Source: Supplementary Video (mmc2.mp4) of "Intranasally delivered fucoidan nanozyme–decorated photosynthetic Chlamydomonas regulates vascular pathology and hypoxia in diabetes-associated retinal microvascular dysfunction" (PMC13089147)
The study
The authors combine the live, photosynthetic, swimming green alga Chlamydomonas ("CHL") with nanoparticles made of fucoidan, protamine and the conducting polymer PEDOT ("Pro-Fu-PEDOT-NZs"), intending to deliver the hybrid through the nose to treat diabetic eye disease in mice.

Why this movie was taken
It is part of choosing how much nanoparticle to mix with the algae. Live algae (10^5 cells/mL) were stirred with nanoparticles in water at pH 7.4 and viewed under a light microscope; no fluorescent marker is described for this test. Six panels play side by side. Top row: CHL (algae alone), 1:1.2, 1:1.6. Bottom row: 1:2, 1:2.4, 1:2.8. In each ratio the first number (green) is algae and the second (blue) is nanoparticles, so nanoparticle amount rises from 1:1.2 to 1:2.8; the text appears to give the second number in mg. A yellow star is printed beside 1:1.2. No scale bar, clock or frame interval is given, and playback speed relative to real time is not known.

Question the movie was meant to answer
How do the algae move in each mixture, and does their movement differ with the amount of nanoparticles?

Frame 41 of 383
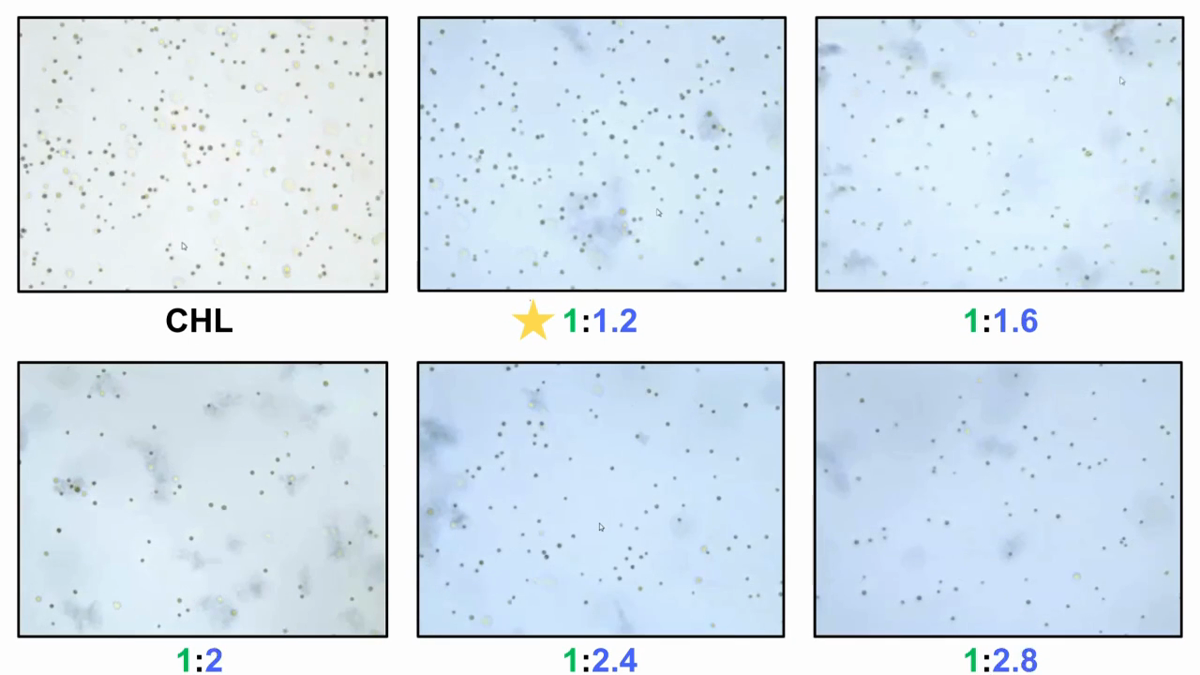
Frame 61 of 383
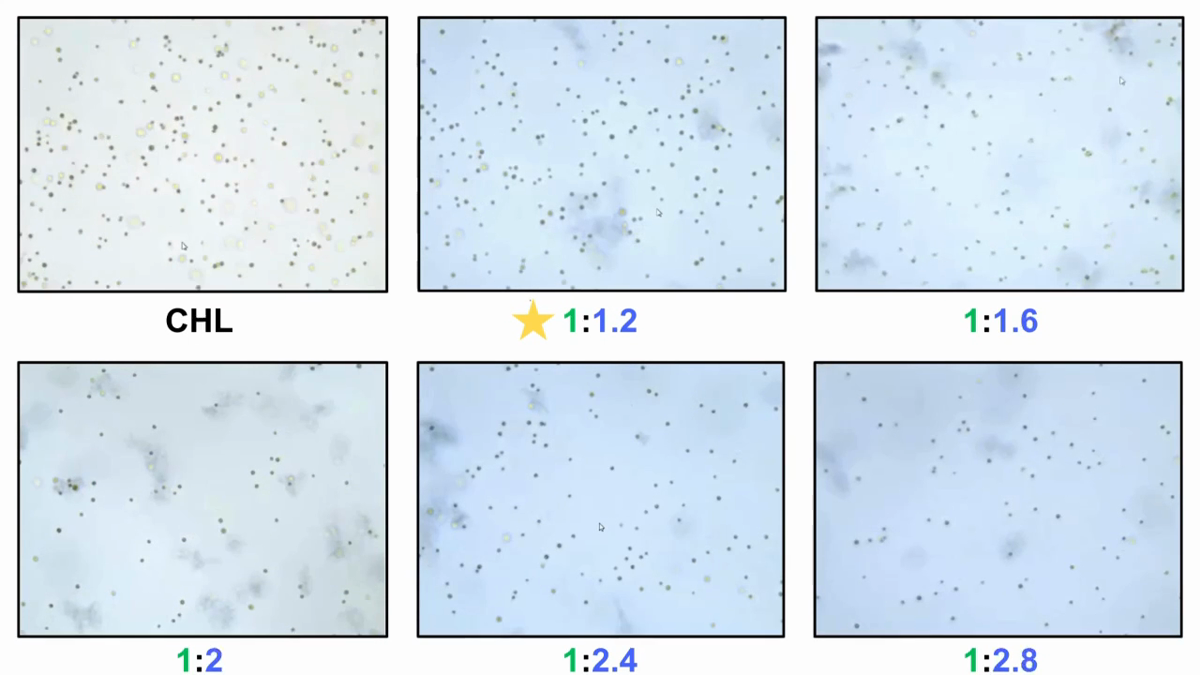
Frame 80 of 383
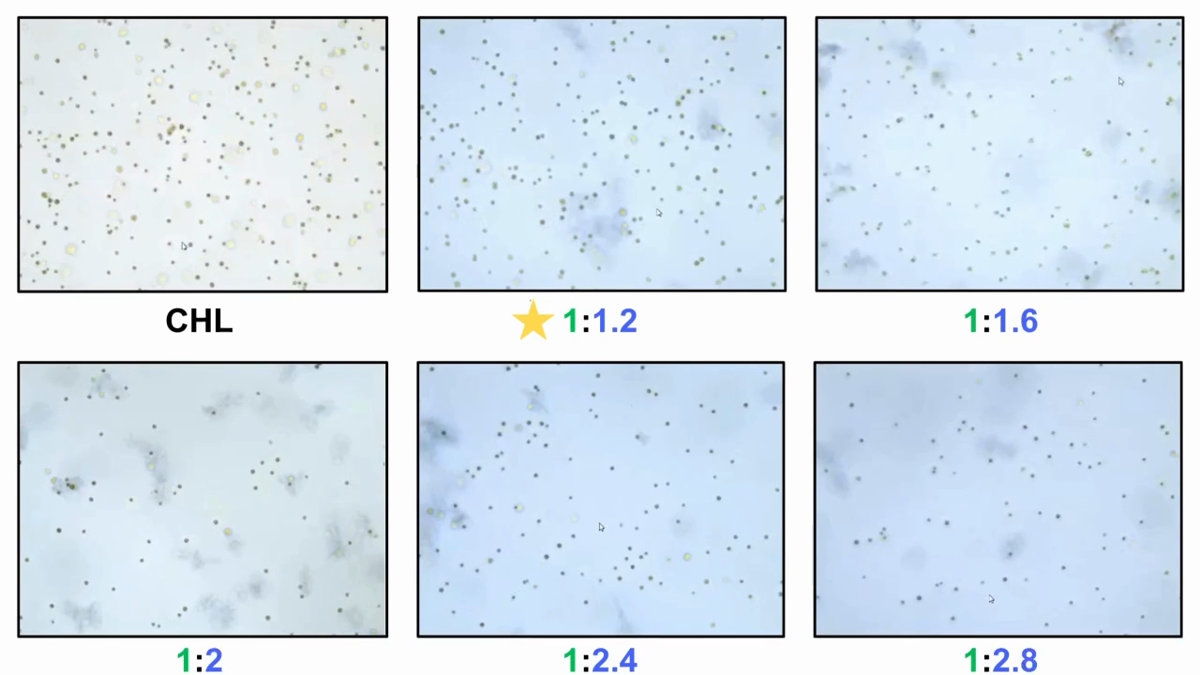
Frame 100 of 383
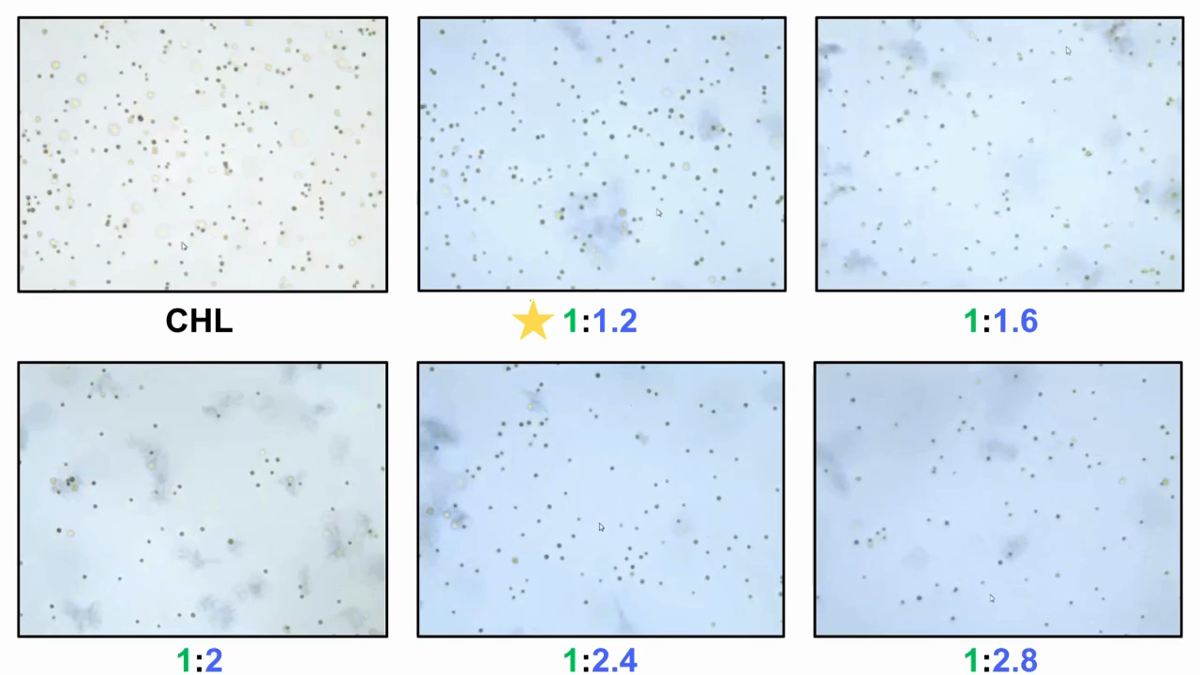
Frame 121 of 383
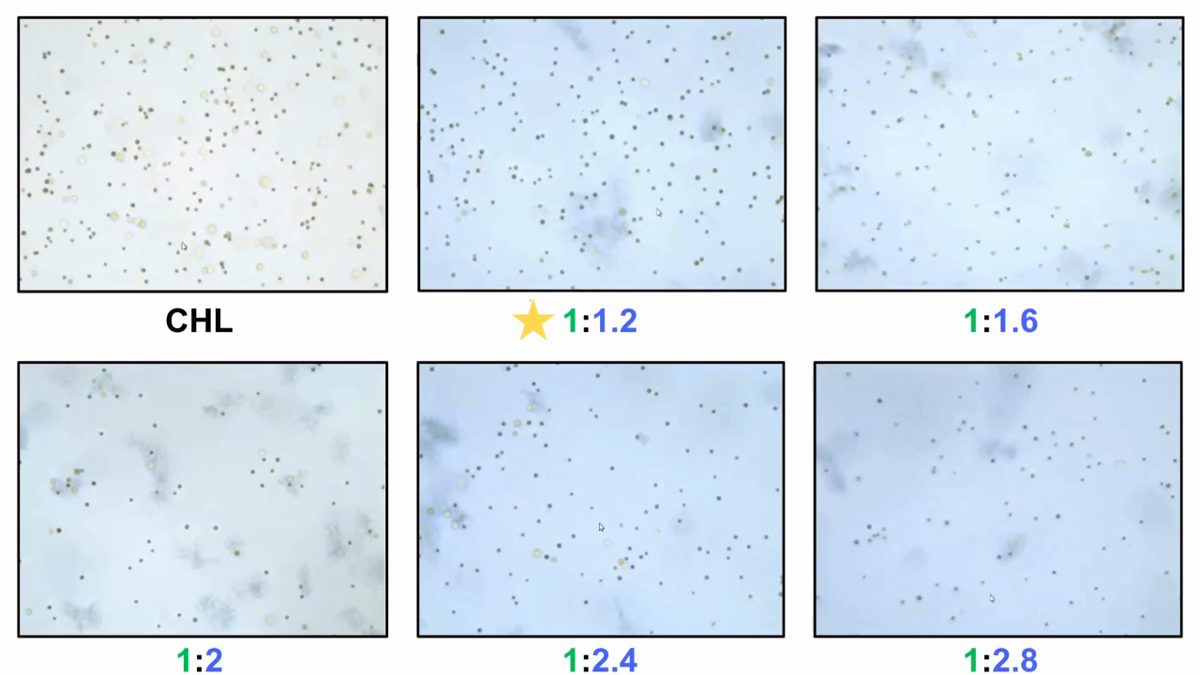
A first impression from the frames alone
The particle effect looks all-or-none: most cells are still, but the swimmers keep near-control step lengths. Seen: in each mixture fixed cells sit beside cells that travel five to nine body lengths on continuous paths. My summary puts swimmers' steps between pictures only 12–25% below control, while the swimming share falls from about 80% to 8–20%. The drop is already present at 1:1.2 and does not deepen steadily. Inference: graded drag from a particle coat should slow most cells, so a switch-like event per cell fits better, such as sticking to glass, loss of flagella or flagellar arrest. The effect may already be saturated at the lowest dose. The swimmers could simply be cells carrying few particles, in which case their motility says little about the loaded hybrid.

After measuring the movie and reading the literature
Nanoparticle mixtures stop many algae, spare some
In all five nanoparticle mixtures in this movie, including the lowest dose that the paper says keeps algae swimming, about half to nine-tenths of the algae stand still, while those that swim in straight runs do so nearly as fast as untreated algae.

What cannot be tested comes first. The movie has one field per condition, no particle label, no resolved flagella and no stirred particle-free control, so the cause of arrest stays open.

What is seen is clear. Untreated Chlamydomonas cross their panel in long tracks; 15 of 143 followed cells were still at mid-movie. In the mixtures the counts were 157 of 170, 115 of 130, 34 of 54, 79 of 88 and 62 of 71, from 1:1.2 to 1:2.8. Window shares are 12% against 88, 88, 61, 85 and 85%, a test that needs no tracking agrees, and simulated fields return the right answer. Away from visible clumps four panels hold at 84-87%, but 1:2 falls to 51%. The drop is full-size at the lowest dose and does not deepen, and the middle dose is mildest.

How fast the survivors swim depends on what is counted. Straight runs in the mixtures are pooled 6% slower than control (151 tracks against 419, interval 12 to 0%), and the same filter would have caught a 25% slowing. Counting all movers, the median falls by 26-44%, more than the reader's 12-25%, because slow cells that turn or loop are in excess. So there is a still class, a near-normal running class and a slow turning class; 'all-or-none' describes the main split only.

Drag alone cannot make cells that are still beside cells that run normally. A per-cell arrest fits better, and charge makes sticking plausible, but positive surfaces weaken flagellar adhesion, and neither colour nor wobble is informative. A flat dose response would also follow from stirring or pH 7.4 buffer shared by all mixtures. I put particles at 0.55 and handling at 0.3.

The paper says motility is robust at 1:1.2 and falls only above it. Fig. 1b gives stills without counts; Fig. 2, the scheme, the graphical abstract and the supplement add no motility data. The movie contradicts the claim at the starred ratio, which is the most useful result.

Precedents exist: coated Chlamydomonas at half speed, and Euglena in PBS, where mainly the still fraction changes. I call this a new case of a known kind. A stirred particle-free control, doses below 1:1.2 and labelled particles would decide.

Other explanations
1. Handling or medium shock (about 0.3). For: flat dose response; mixtures were stirred at 300 rpm at pH 7.4, with PBS listed as a pH 7.4 buffer; direct PBS transfer left under 10% of Euglena motile. Against: nothing in the movie. Whether CHL was treated alike is not stated.

2. Sampling of the focal plane or unequal slide age (about 0.1). Settled still cells could inflate the share. Against: moving dark blobs per picture fall from 191 to 20-40; still share is steady in time. The depth imaged and slide ages are unknown.

3. Graded drag as the whole cause (below 0.05). Against: zero-speed spike and near-control straight runs. It may add to the slow class and the 6% slowing.

4. Trapping in visible clumps alone (below 0.05; larger part in 1:2). Against: off clumps the still share stays 0.84-0.87 in four panels. For, in 1:2: 0.79 on clumps against 0.51 off, partly from clump texture detected as cells.

5. Tracking or encoding artefact (below 0.03). Against: simulations and the tracking-free test.

Swimmers carry fewer particles: untested. Colour differences are small, change sign between panels and occur in CHL too.

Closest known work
Nearest in pattern: PMC13413957 (opened), Euglena in PBS: bimodal speeds after direct transfer, and in acclimated cells changes mainly in the near-zero fraction 'rather than a marked change in the swimming capacity of active cells'. Differs: other alga, salt, no particles.

Nearest in system: PMC7435244 (opened), Chlamydomonas with chitosan-iron oxide coat: mean speed 109 to 56 um/s, about 89% coated, Pluronic-treated channels; cites beads near flagella hindering motility. Differs: no still share in the passages read.

PMC12436520 (opened): silver ions slow Chlamydomonas and increase turning; non-motile cells removed first.

PMC7759384 (opened): positive surface charge weakens flagellar adhesion, which argues against ordinary flagellar sticking to particle-coated glass.

Abstract only: PMC5701020, PMC9683786.

Left as new: a still/swimming count for this nanozyme-alga mixture, and its conflict with the paper's 1:1.2 claim.

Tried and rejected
Colour as particle load: no usable signal. Stop/start rates: automatic counts (2-11 per mixture panel, 14-17 in CHL, 0-4 in simulation) include swimmers crossing still cells; only some viewed examples are real, so no rate is claimed. Two mover modes: weak. Signed turning bias: none evident. Strong slowing of straight runs: not found, though a 6% pooled slowing is. Clumps as the whole cause: rejected in four panels, part cause in 1:2. Yellow defocused blobs: detector not validated, not used.

